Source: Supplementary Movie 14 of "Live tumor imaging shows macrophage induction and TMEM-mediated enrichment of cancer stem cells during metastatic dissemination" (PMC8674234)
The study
The authors use a fluorescent reporter of stem-like state and multiphoton intravital microscopy to follow cancer stem cells in mammary tumors of living, anaesthetised mice, and study how they relate to macrophages and blood vessels.

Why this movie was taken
It follows one reporter-positive cell near a vessel in an orthotopic primary tumor grown from human MDA-MB-231 cells. Tumor cells carry tdTomato (red, volume marker) and SORE6>GFP (green, destabilised GFP switched on by SOX2/OCT4 activity or their paralogs); cells with both can look yellow. Macrophages express CFP (cyan); the host is probably the Rag2-knockout MacBlue mouse. Blood vessels are gray (quantum dots in the methods). A green line outlines the followed cell; white dotted lines mark the vessel edges. What plain dark blue shows is not stated for this movie. Single panel, 46 frames; no frame interval or scale is given for it.

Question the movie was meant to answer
How do the position and shape of the outlined reporter-positive cell relative to the vessel change, if at all, over time?

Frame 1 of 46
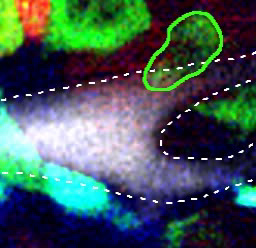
A blood vessel in the living mammary tumor forks around a wedge of tissue, with cancer cells and macrophages packed along its wall. Endothelium normally separates tumor from blood, and here the quantum-dot plasma label stays mostly within the marked edges, so the vessel is holding its contents without an obvious large leak. Destabilised GFP reports recent SOX2/OCT4-type activity, because the protein is lost soon after transcription stops. Several tumor cells near the vessel have strong SORE6 signal; the followed cell is dimmer, and the tdTomato signal of its body does not clearly exceed that of the surrounding tissue, so it may be weakly active or only grazed by the optical plane.

That cell is elongated, with about three quarters of its profile, the broad body, in the tissue and a narrower end overlapping the vessel margin near the fork. It could be touching the wall, inserting a protrusion through it, or lying above or below it; one plane cannot separate these. CFP-positive macrophages straddle the opposite wall, and none is evident touching the followed cell. In other mammary tumors, perivascular macrophages in stable contact with a tumor cell and endothelium open the junctions transiently and let tumor cells enter the blood (PMC12399421). The movie tests whether this cell stays put, crawls along the vessel or crosses into it; a single frame shows position, not movement.

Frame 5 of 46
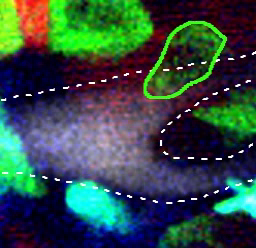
The followed cell keeps its foothold at the vessel, with its narrow end over the margin near the fork and its broad body in the tissue; its waist has become shallower. More of it now lies inside the marked edge, but neighbouring tumor cells shift the same way against the fixed vessel outline, so most of that advance is probably tissue drift rather than crawling or entry.

The macrophages are more dynamic. The CFP-positive cell on the opposite wall stays stretched against its neighbour until frame 3, then appears shorter, rounder and separated by a gap in frame 4. Rear retraction during migration along the wall would explain this, but the field shifts at the same step, so a change of focal plane could contribute. Another macrophage farther along extends processes toward the vessel.

Plasma signal fades without obvious pooling outside, favouring quantum-dot clearance or focus drift over a large leak. No macrophage visibly touches the followed cell.

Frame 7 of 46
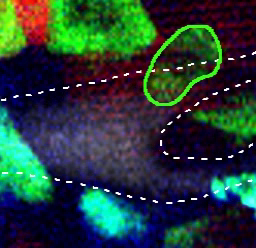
The followed cell is shifting its bulk toward the vessel side while staying anchored at the wall. Its narrow end becomes a rounded lobe reaching slightly deeper inside the marked edge, its waist smooths out in frame 6, and by frame 7 the cell is bean-shaped, indented on the side facing the fork. Its upper end settles toward the wall too, but the lower lobe's widening exceeds the small, uneven shifts of neighbouring tumor cells, so drift alone explains this less well than before. Actomyosin-driven flow of the cell body toward an attached front is plausible, though a tilted cell sliding through focus could look similar; entry is not shown.

Across the vessel, the CFP-positive macrophage moves off the wall and along it, widening the gap to its neighbour, which supports migration. The farther macrophage loses its lower arm as its upper processes extend over the margin, as expected of a cell probing the perivascular space. Neither touches the followed cell. Plasma label keeps fading without visible pooling.

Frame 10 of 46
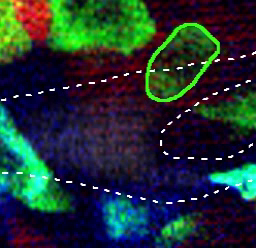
The followed cell has not carried its advance any further. It stays at the wall, but the lobe inside the margin pulls back slightly, and by frame 9 most of its fork-side flank has withdrawn, turning the bean into a blunt oval. Neighbouring tumor cells shift modestly the same way, so drift may explain the retreat, but less well the lost indentation, which may reflect cortical relaxation or a changed optical section. The sustained shift toward the vessel suggested at frame 7 now looks more like a reversible fluctuation.

Macrophages remain livelier. The one across the vessel continues along and away from the wall while dimming, probably leaving focus. The farther one's ragged front fades, then reappears in frame 10 as a tapered process along the inner side of the margin, consistent with renewed probing. On the opposite wall, the CFP-rich part narrows to a strand while a GFP-rich tip extends outside the vessel, suggesting a macrophage and tumor cell overlapping, though signal overlap leaves this uncertain. None touches the followed cell.

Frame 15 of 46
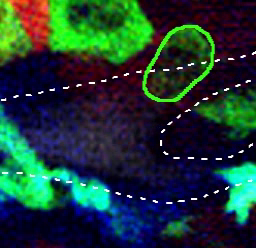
The followed cell keeps its place while its SORE6 signal weakens, and macrophages remodel quickly on the opposite wall. It still straddles the margin, a little under half of its profile inside. Its angular upper corner rounds off by frame 11; after that its hand-drawn outline is reused unchanged, so small shape changes cannot be read. Its GFP drops by about a quarter in frame 13, and the lobe inside the margin falls most, becoming dimmer than the body in the tissue. The large SORE6-positive neighbour does not dim, so the lobe is probably thinning or tilting out of focus; loss of SOX2/OCT4 activity should dim both ends together.

Across the vessel, the strand-like macrophage changes little through frame 13. In frame 14 it has a blunt tip at the margin, with a separate CFP-positive spot just outside; by frame 15 a narrow bridge links it to a bulky mass along the wall. This could be a protrusion filling with cytoplasm as the cell crawls, or a second macrophage entering focus and making contact, which the isolated spot favours.

The farther macrophage withdraws its tapered process by frame 12, then sends branches outward into the tissue, so its perivascular probing is reversible. No macrophage touches the followed cell.

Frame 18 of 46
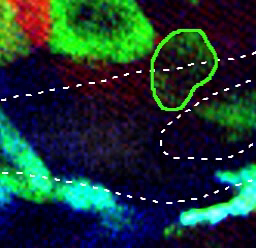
The followed cell is reshaping toward the far wall of its vessel branch. In frame 17 its lower lobe deepens inside the margin and its fork-side indentation appears again. By frame 18 that end reaches the marked edge of the tissue wedge, while the upper body lies slightly nearer the vessel, and the profile is about half inside. The large SORE6-positive neighbour rounds its corner and advances less than the lobe does, so drift alone explains this poorly. Renewed protrusion is plausible, but the deepened lobe is much the dimmer part of the cell; the SORE6 signal stays concentrated in the upper body outside the margin. A thin process, or one sliding above or below the lumen, would fit as well as entry.

The farther macrophage swings its probing along the outside of the vessel. Its short spur gives way to an elongated segment, apparently detached in frame 16 but joined to the body afterward, suggesting an arm partly out of plane. Its tip nears a small SORE6-positive profile, while another branch remains inside the margin. On the same wall, the earlier macrophage bridge disappears, then reforms and broadens, consistent with labile contact or focal change. None touches the followed cell.

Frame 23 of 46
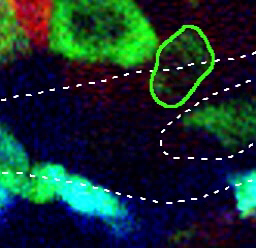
The followed cell changes shape without moving further into the vessel. It holds its bean-like outline through frame 21, then in frame 22 becomes a slanted oval: the fork-side indentation straightens and the flank facing the large SORE6-positive neighbour draws in. That neighbour's corner bulges toward the same flank, so crowding may contribute alongside cortical contraction or a changed optical section. The lower lobe eases slightly off the wedge edge, so the deepening at frame 18 now looks like another fluctuation rather than the start of entry.

The farther macrophage reverses its probing. Its arm outside the vessel reaches the small SORE6-positive profile in frame 19, pulls back, and thickens at its tip before shortening sharply by frame 23. A fine process inside the margin, directed toward the wedge in frame 21, is also gone. Retraction into the cell body is likely, though the arm may have left focus. The SORE6-positive profile stays behind, so any contact was brief.

In the wedge, a SORE6-positive cell extends its tip toward the fork wall. No macrophage touches the followed cell.

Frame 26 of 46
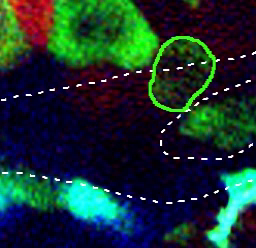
The followed cell draws its upper end toward the vessel and rounds up while its lower end stays at the wall. The upper end drops in frame 24 and the cell broadens into a stubby, bean-like oval by frame 26. The lower end meets the wedge edge again, leaving somewhat over half its profile inside the margin. The large SORE6-positive neighbour and the wedge cell shift the same way, but only about half as far, and the adjacent tdTomato-positive cell stays put, so tissue drift explains part of this. The tissue the upper end leaves is empty of GFP, so the retreat is not only a redrawn outline. Rear contraction would fit, as would a tilted cell changing section; earlier reversals argue against calling this entry.

The farther macrophage sends its arm outward again. It lengthens through every frame into a long, footed process approaching the small SORE6-positive profile, better explained by protrusion than focal flicker, and a gap remains.

On the opposite wall, a rounded lobe over the lumen vanishes by frame 24, too abruptly to separate retraction from focus loss. The adjoining mass then flattens against the margin, and its GFP-rich part dims as the CFP-bright macrophage becomes compact. No macrophage touches the followed cell.

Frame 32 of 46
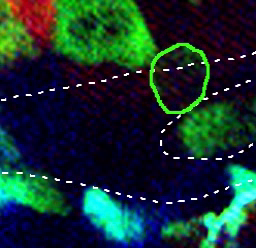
The followed cell brings its trailing end closer to the vessel, but its SORE6 signal collapses as it does so. In frame 27 the upper end drops abruptly and the cell becomes nearly round; by frame 29 it is a compact oval tapering toward the wedge, about 70% inside the margin, and its outline is then reused unchanged. The large SORE6-positive neighbour shifts the same way in frame 27 and drifts back by frame 32, while the followed cell's redrawn profile stays deeper, so drift explains only part. Its GFP falls by more than half between frames 26 and 32, while the neighbour's falls only slightly. What remains sits mainly at the upper end, near or outside the margin, and the part inside the vessel is almost empty. Withdrawal of the rear would fit an advancing cell, but that pattern leaves the inner end weakly supported; it may be slipping out of the optical plane.

The farther macrophage splits its outward arm into knobbed branches, whose tips reach the edge of the small SORE6-positive profile by frame 32. Its fine luminal-side process flickers, consistent with two-sided probing. The compact macrophage turns away from the wall, widening the gap to its GFP-rich neighbour, while another CFP-positive process appears over the lumen upstream or downstream, plane uncertain. None touches the followed cell.

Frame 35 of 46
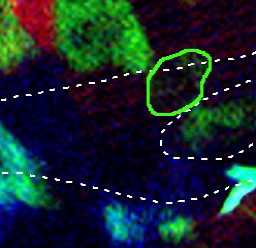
The followed cell settles a little deeper within the marked vessel margin, about 80% of its profile now inside. By frame 35 it is a slanted, broader-ended shape with its upper end nearer the vessel and a shallow fork-side indentation. Neighbouring tumor cells, tdTomato-positive as well as SORE6-positive, shift toward the vessel by nearly the same amount, so drift can explain the descent, though less well the widened inner end. Cytoplasm flowing into an advancing front would fit. Its GFP more than doubles in one frame, at frame 34, too abruptly for new transcription to be likely, so changing focus probably governs how much of this cell is seen. Entry remains unproven.

The farther macrophage switches its probing back toward the lumen side. Its inner spur fades through frame 34 while the outward branches persist beside the small SORE6-positive profile; by frame 35 those branches are gone, leaving one tapered arm, and a bold spur overlaps the lumen. The small profile brightens next to them and stays bright after they leave. Induction by contact is conceivable, but the compact macrophage fades, the wedge cell becomes patchy and the other CFP-positive process enlarges over the opposite margin at the same time, which points to a focal shift alongside real motility. No macrophage touches the followed cell.

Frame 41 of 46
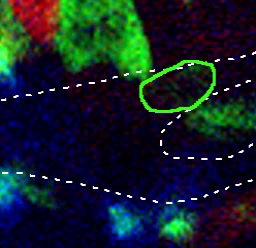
The followed cell now brings nearly all of its body within the marked vessel edges and turns its long axis along the branch. It pulls in its upper end as a rounder oval in frame 38, then in frame 40 flattens into an oval slanting between the two walls, with only its rim at the tissue-side margin. Faint but real GFP fills this profile, while the tissue its body once occupied has none, so the relocation is more than a redrawn outline. Rear retraction followed by realignment within the vessel would fit intravasation. The large SORE6-positive neighbour's tip pushes over the margin by a similar distance although its body barely moves, so shared protrusion, crowding or a local focal change may contribute, but none accounts for the reorientation. With plasma label gone, one plane cannot prove the cell is in the lumen.

The farther macrophage withdraws its lower arm by frame 37, dims to a trace and is gone by frame 41, while the small SORE6-positive profile it had approached remains bright. The CFP-positive process over the opposite wall shrinks abruptly in frame 38, as another CFP signal emerges beside tumor cells away from the fork; this shared timing suggests partial refocusing. No macrophage visibly touches the followed cell during the shift.

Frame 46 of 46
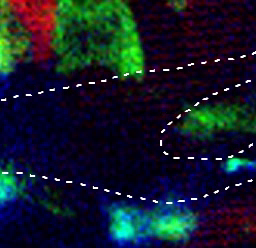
The followed cell completes its move within the vessel margins while its SORE6 signal fades out, as expected if intravasation is finishing, but it is not seen being carried off. In frame 42 its outlined tissue-side rim clears the margin and it lies elongated along the branch. In frame 43 it shortens to a blunter oval and stays there in frame 44, with a little GFP showing beyond the outline toward the wider trunk. No outline is drawn from frame 45, yet specks of GFP well above the empty lumen still lie along the same stretch of branch, fainter again in frame 46 and mostly at the trunk-ward end. A freely flowing cell should leave at once, so the lingering trace suggests a cell held at the wall, a remnant, or a cell sinking gradually out of the optical plane.

The large SORE6-positive neighbour and the wedge cell remain visible, arguing against a wholesale focus change.

A CFP-bright macrophage process appears along the other side of the wedge in frame 42, advances, shortens by frame 45, then partly re-extends. On the opposite wall, the compact macrophage brightens, and by frame 46 CFP bridges toward the small SORE6-positive profile that the farther macrophage had approached, suggesting contact or overlap. No macrophage visibly touches the followed cell.

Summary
Tumor cells reach the blood by squeezing through or between endothelial cells, a step that perivascular macrophages assist in other mammary tumors (PMC12399421). No frame interval is given, so times are frame numbers. The followed SORE6-positive cell starts with its body in the tissue and its narrow end over the vessel margin, about a quarter of its profile inside (frame 1). Through frame 23 it advances and retreats in small steps, its lobe reaching the far margin at frame 18 with about half inside. It then draws in its trailing end and rounds up (24-32, about 70% inside), settles deeper (33-35) and turns along the vessel (38-41). Its outline clears the tissue-side margin at frame 42 and shortens at 43. No outline is drawn from 45, but a faint GFP trace persists in the branch to frame 46. This is consistent with intravasation; removal by flow is not shown. Macrophages meanwhile extend and withdraw processes on both sides of other wall segments, but none visibly touches it. Plasma label fades to background by about frame 23 with no visible pooling, so there is no evident large leak while it could be detected.

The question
The outlined cell moves from mostly outside to wholly inside the marked vessel edges. Its shape goes from elongated across the wall (frame 1), through a blunt or bean-like oval (10-23), to compact (27-32), then elongated along the branch (40-42) and a shorter oval (43-44). Neighbouring SORE6-positive cells also shift toward the vessel, roughly half as far, while the adjacent tdTomato-positive cell shows little net movement; rigid tissue drift therefore cannot explain the whole displacement. The movie answers the question clearly for outlined position and shape, but only partly for true entry into blood. The outline is hand-drawn and reused unchanged over runs of frames (such as 11-16 and 29-33), so apparent pauses and sudden steps are partly annotation. Its area falls by over 40% as the signal fades, which suggests part of the cell lies out of plane or below detection. Plasma label is gone before the main shift, and one plane cannot exclude passage above or below the lumen. Frames 1, 18, 32, 41, 42 and 45 are the most informative.

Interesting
First, entry looks uneven: early protrusion reverses, whereas the later withdrawal of the trailing end largely persists. The cell may probe until the endothelium yields, then pull its rear through by contraction. Confidence is moderate, because neighbours move too and the lobe inside the vessel is the dimmer part through frame 32. Time-lapse stacks with labelled endothelium and myosin inhibition would test this.

Second, the followed cell's GFP falls well over 80% by frame 32 while the large SORE6-positive neighbour keeps most of its signal. It could be losing SOX2/OCT4-type activity, but the inner lobe dims before the body and the signal more than doubles in one frame at 34, which favours changing focus. No tdTomato clearly above the surroundings is available as a volume control. Confidence in a reporter change is low. GFP normalised to a bright, stable volume marker through depth would separate these.

Third, no macrophage visibly touches the cell during the crossing, while one farther along probes both sides of a wall and twice reaches a small SORE6-positive profile. That profile dims after the first approach, then brightens during the second and stays bright. In co-culture, macrophage contact activates Notch1-dependent invasive programs in MDA-MB-231 cells (PMC5129016), so local induction is conceivable, but refocusing at frames 33-38 is an equal alternative. For the followed cell, macrophages may act from outside this plane, may have opened the site earlier, or may be unnecessary. Confidence is moderate for no contact in this plane, low for the cause. Volumetric imaging with macrophage depletion would help.

